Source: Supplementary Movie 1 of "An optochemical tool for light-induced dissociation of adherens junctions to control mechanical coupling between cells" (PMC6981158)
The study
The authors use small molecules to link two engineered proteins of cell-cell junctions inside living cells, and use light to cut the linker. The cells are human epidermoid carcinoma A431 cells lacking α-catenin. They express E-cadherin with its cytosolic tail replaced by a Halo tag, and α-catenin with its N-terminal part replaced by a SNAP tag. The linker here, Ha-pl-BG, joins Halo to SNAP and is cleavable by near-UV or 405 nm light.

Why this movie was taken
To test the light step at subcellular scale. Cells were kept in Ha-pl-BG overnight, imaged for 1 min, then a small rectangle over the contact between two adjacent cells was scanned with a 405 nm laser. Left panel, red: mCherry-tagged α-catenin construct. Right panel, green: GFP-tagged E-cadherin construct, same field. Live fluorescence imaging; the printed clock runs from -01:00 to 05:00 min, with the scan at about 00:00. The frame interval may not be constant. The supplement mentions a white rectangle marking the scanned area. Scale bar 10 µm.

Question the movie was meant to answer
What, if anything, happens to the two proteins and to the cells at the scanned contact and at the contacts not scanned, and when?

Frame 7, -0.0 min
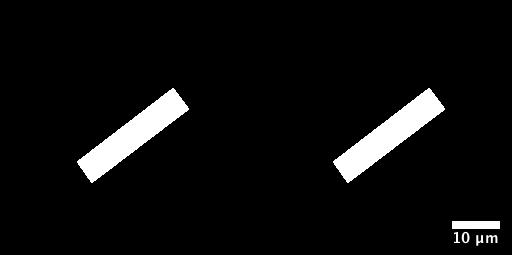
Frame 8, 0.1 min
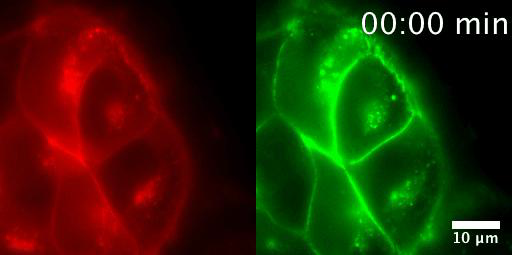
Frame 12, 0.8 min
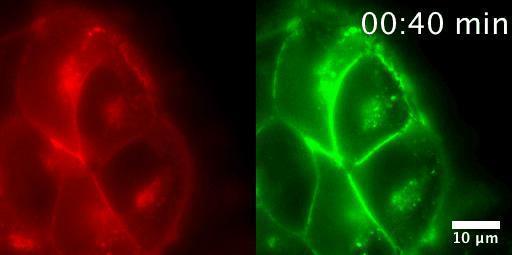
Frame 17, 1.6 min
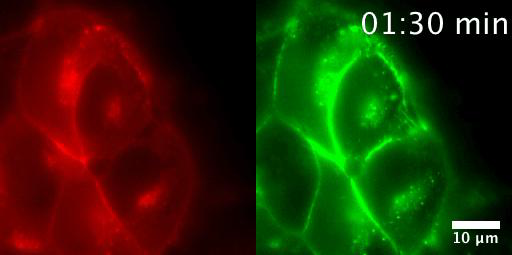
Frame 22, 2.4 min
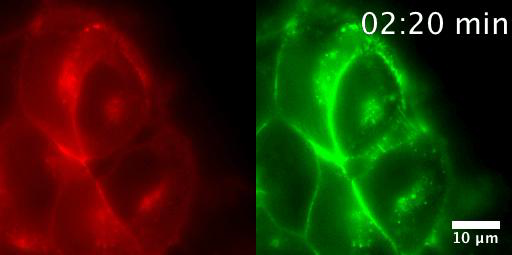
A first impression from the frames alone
The contact peels inward from both ends although light covered its full length. Frames: the marked rectangle covers the whole border, and most of α-catenin's line is gone in the first image after light. Sharp E-cadherin nevertheless disappears from the inner and outer ends first, while the middle stays bright until about 1:40. Inference: after the actin link is lost, separation behaves like a crack running from the vertices, where neighbouring cortices pull. The ectodomains in the middle hold while they are shielded from load. Uneven cleavage along the line or membrane tilt at the corners could give a similar pattern.

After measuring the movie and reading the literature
Unlinked cell contact opens from both ends inward
In the one cell-cell border filmed, after light cut the link between E-cadherin and the cell skeleton along its whole length, both ends opened first while a bright middle piece held for about another minute and then broke up.

One contact was counted (1 of 1), in one plane. No opened movie can repeat it. No z-stack, partial cut, myosin inhibition or actin signal exists, so the cause is untested.

The claim is that a contact lit along its full length separates from its ends. The pixels agree. The rectangle covers the whole border. The sharp E-cadherin line is 16.5 µm long just after light, 15.4 µm at 30 s, 10.6 µm at 50 s, 7.1 µm at 90 s and gone by 140 s. Half-loss comes at 50 s at both ends and at 110-130 s in the middle. Gaps open at both ends, dark in the α-catenin image. The unscanned lower contact keeps its E-cadherin; the thin left one could not be traced reliably.

Several measurements narrow the first reading. The outer 4 µm let go together by 50 s with no clean order among themselves, and that end widens before it vanishes, so tilt may exaggerate it. The inner front creeps at about 2.3 µm/min. The last piece does not peel; after 100 s it fades as a whole and breaks into dots. α-catenin contrast keeps 33-50%, so it is not mostly gone. In absolute terms the residue is slightly highest in the part that lasts longest, which weakly favours uneven cutting; per E-cadherin it is highest at the inner end, which opens early, and lowest in the outer half. Uneven cutting is therefore less likely but not excluded.

The best explanation is ordinary adhesion mechanics: without the cortical anchor, cell rounding loads the edge of the patch, which fails first. Tension, pull from neighbours and shielding of the middle are inferred. The inner end was already dim near the corner before light, a possible starting notch.

The paper reports that E-cadherin stays until detachment at about 30 s, plotted at one line across the contact. I place that line about three quarters of the way towards the outer end, where failure is early; the middle holds over a minute longer. No profile along the contact is shown in what I saw. Peeling theory already predicts shrinking patches and fronts near 50 nm/s, and modelled doublets concentrate stress at the edge. What is left as new is the order and timing in this single contact: a real detail, unplotted in the paper, and a new case of a known kind.

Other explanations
1. Uneven cleavage. Residual α-catenin per E-cadherin in f8-10: 0.141 at the inner end, 0.109-0.130 in the inner-middle, 0.083-0.094 in the outer half. For: the outer half, lowest, fails fast; the absolute residual is highest at 34-44 px (9.7, against 6.0-8.0 elsewhere), in the part that lasts longest; the retained fraction is lowest at the inner end (0.33). Against: the inner end opens early despite the highest ratio to E-cadherin, though the bright wall nearby may inflate it; other fractions (0.35-0.50) do not follow detachment order. Residual red may include green bleed-through or blur, since it tracks the green line. About 20% as main cause.
2. Tilt or focus. One widefield plane. The outer end widens to 2.0-2.3 µm before it vanishes while the middle stays 1.1-1.3 µm, so tilt may exaggerate its speed. Against: separated membranes and dark red gaps. About 10% as main cause, perhaps 30% as contributor at the outer end.
3. Pulling by retained neighbours at vertices: possible at the inner corner; the outer end is near a free edge. Not separable from rounding.
4. Pre-existing weak spot: E-cadherin is already dim near the inner vertex before light (24-31 against 60+ units). Compatible with edge-first peeling.
5. Photodamage by 405 nm: green in the middle dips about 15% at once and recovers by 30 s (69 to 84). No 405 nm control at this scale found; about 5%.

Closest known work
Nearest opened: PMC9240675 (passages), theory of peeling of membranes joined by mobile bonds. Same: patches shrink from the edge; fronts at constant speed for low-mobility bonds (about 50 nm/s, or 3 µm/min; here 2.3-2.6 µm/min over part of the time) or diffuse tear-out. It cites shrinking, concentrating patches in pulled doublets and embryo hydraulic fracture. Differs: model, no cut of an actin link; the speed match is order of magnitude and not a test. What is left as new: the measured order and timing in one contact after light-cut α-catenin coupling.
PMC6981158 (source, opened): same contact; E-cadherin stability and detachment time at one line; no order along the contact.
PMC6481720 (passages): suspended doublets under flow; modelled stress concentrates at the junction edge. Differs: imposed shear, no uncoupling, no detachment seen in the passages read.
PMC13741950 (abstract opening only): opening of tricellular vertices in fly follicle epithelium; different tissue and cause.
Ten searches returned no paper measuring this order; classic pulled-doublet papers were not reached.

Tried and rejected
Tested refocus, saturation, duplicate frames, whole-image intensity and unscanned contacts by the same tracing. Unfavourable or unresolved: the thin left contact loses trace contrast (23 to 7.5 units by 20 s, already falling before light, to near 2 late). I think that the straight trace left a bent line, but did not verify this, so 'all unscanned contacts are stable' is not claimed. The top-left trace crosses blurred structure and is not used. Whole-image green brightness steps up at f14-17 (38 to 40), so small rises in the middle are unsafe. The curvature fit was too coarse. Inward concentration of E-cadherin as the main process was rejected: line total falls. A crack as description of the whole event was rejected: the outer block and the final collapse do not travel.

